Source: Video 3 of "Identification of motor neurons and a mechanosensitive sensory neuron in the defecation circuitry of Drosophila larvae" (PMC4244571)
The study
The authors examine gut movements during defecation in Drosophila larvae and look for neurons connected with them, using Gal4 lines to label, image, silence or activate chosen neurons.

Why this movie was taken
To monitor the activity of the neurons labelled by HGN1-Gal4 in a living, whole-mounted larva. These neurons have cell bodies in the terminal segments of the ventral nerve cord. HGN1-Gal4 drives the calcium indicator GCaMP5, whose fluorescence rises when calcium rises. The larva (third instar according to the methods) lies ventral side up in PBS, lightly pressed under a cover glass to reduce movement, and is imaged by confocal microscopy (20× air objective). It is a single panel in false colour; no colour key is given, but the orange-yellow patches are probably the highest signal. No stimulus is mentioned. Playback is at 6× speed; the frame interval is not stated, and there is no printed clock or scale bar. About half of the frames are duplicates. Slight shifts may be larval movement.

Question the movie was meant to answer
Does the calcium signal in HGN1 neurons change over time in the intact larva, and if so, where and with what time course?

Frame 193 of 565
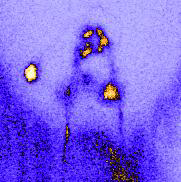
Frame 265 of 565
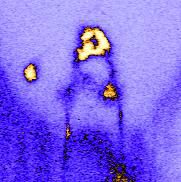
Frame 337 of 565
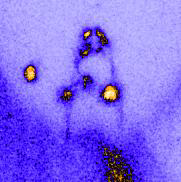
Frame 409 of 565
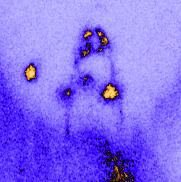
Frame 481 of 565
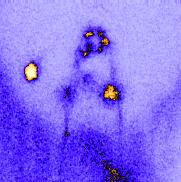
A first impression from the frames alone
Tissue appears to move as the HGN1 neurons start to fire. Seen: at frame 339 the ring is strongly lit, but the first-track soma and the middle patch lose the cores they had at 337. The nearby diffuse tissue weakens and shifts toward the first track, while the labelled neurons hardly move sideways. By 355 the cores and the tissue are back. My notes record a similar dip just before the 205 burst, and one somewhere before the 550 burst. Inference: the larva is intact and these neurons probably innervate hindgut muscle, so the shift could be a gut or body-wall contraction tied to the burst. That would make the haze an accidental readout of motor output, which the movie was not designed to show. If movement comes first, sensory feedback or stretch could trigger the burst, or one command could drive both. A chance posture change is possible, and not every burst clearly shows a dip.

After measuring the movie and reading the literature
Tissue slides near some bursts, probably larval movement
In one gently pressed living fly larva, tissue beside the nerve cord slid and cell bodies dimmed just before or during three of six bursts of the defecation neurons, but three similar slides came without a burst, so this is most likely larval movement shifting the focus rather than a readout of gut contraction.

The HGN1 neurons sit at the tip of the larval nerve cord and drive the anal sphincter. No red marker, depth stack, gut image or unregistered version accompanies this movie, so what moved, and why, is untested.

The event itself is real. At frame 339 the ring of neurites lights up, while the left soma and middle patch lose almost half their signal and tissue on the right slides about 11 px; it recovers in two or three frames. The tissue begins to change one frame before the ring. The right soma does not dim.

The link to bursting is loose. After frame 130 there are six slides above 4 px. Three fall in the five frames up to a burst (144, 263, 339); three do not (292, 480, 523); three of six bursts have none. Changing the threshold gives two to four bursts with a slide. Enrichment before onset is significant in the late segment (shift p=0.002, right haze p=0.014), but the window was chosen afterwards, two events carry it, right haze fails with all nine onsets (p=0.30), and two of four measures are also significant after onset. I treat it as a hint.

The most likely cause is ordinary larval movement. Four of the five other slides share the tissue pattern of 339 (r=0.70-0.86; 263 only 0.47). In three of five slides away from a ring burst, the somata lose contrast while the left track gains it, as if the cord tilted through the focal plane. The other two do not fit: at 263 the somata hardly change, and at 480 the right soma brightens. At 339 the burst masks the test.

Neuron stillness is partly made by processing. Some frames carry replicated edge rows, and Methods say most series were aligned because larvae move. Relative sliding remains real; absolute movement cannot be recovered.

Contraction of the innervated hindgut is a poor candidate, since Figures 1 and 7 place it far behind the cord, though gut was not imaged. A required mechanical trigger is unlikely: bursts occur without a visible slide, and isolated cords burst. Facilitation is not excluded, because anal stimulation excites these cells and ablating the sensory neuron slows them.

No opened movie repeats it: Video 7 shows no shift above 4 px, but it labels sensory axons; Videos 5 and 2 cannot test it. Movement and scattering tissue altering fluorescence in larvae is already described (PMC12214772). What remains is a warning that soma dips here need not be calcium, and a weak timing hint from one larva.

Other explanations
(1) Contraction of the innervated hindgut in the defecation cycle: 3 of 6 bursts preceded or met by a slide, and the paper puts hindgut drive before HGN1; against, 3 of 6 slides lack an HGN1 burst, 3 of 6 bursts lack a slide, and Figures 1M and 7 place that gut far behind the cord. A weak HGN1-independent gut movement is not excluded because gut was not imaged. About 10%. (2) Movement as a necessary or sufficient trigger: under 5%; bursts occur without a visible slide, slides without bursts, and isolated cords burst (Figure 4 supplement 1). A facilitating sensory input is different: about 10%; probing the anus excites these neurons and ablating its sensory neuron lengthens intervals. (3) True inhibition of somata: under 10%; haze and tracks change as well, but there is no red channel to rule it out. (4) Registration pulled by the bright ring: about 5% as main cause; burst-free slides have similar maps, far-left haze and background barely change, yet registration does hide absolute motion. (5) Chance timing of larval movement: about 45%; this is compatible with the best explanation.

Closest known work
PMC12214772 (opened, passages) is nearest: in freely crawling Drosophila larvae the brain deforms, and movement and intervening scattering or autofluorescent tissue change measured fluorescence, even of calcium-insensitive protein. Same: larval CNS, moving tissue mimicking signal. Different: other neurons, two-photon, unrestrained, red-channel corrected. PMC6197219 (opened, passages): large tissue deformations and image registration in dissected adult nerve cord. PMC4244571 (opened): source; acknowledges and corrects movement. Left as new: only the suggestive clustering of slides before HGN1 bursts in one larva; none of four searches returned a paper on it.

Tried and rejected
Timing tests, all: minimum in the five frames up to onset, circular-shift null, late segment: shift p=0.002, right haze p=0.014, far-right haze p=0.002, edge p=0.007. Against: the window was chosen after seeing the data; n=6; leaving out 148 or 339 gives 0.06 for shift, 0.11-0.15 for right haze, 0.04-0.08 far-right haze, 0.07-0.15 edge; with all nine onsets right haze p=0.30 and far-right haze 0.07 (shift 0.007, edge 0.009, but early frames are unreliable). The post-onset window (+1..+6) is null for shift (0.998) and right haze (0.99), but not for far-right haze (0.028) or edge (0.023), so strict pre-onset timing is not uniform. A narrower window of one frame either side gives p=0.06. Rejected: exact duplicate frames; exposure dip (background steady); rigid whole-field shift (haze 11 px, cells about 1 px); consistent cell displacement at every burst (varied between onsets and overlapped the quiet-time null); noise texture as a registration proxy (not decisive).

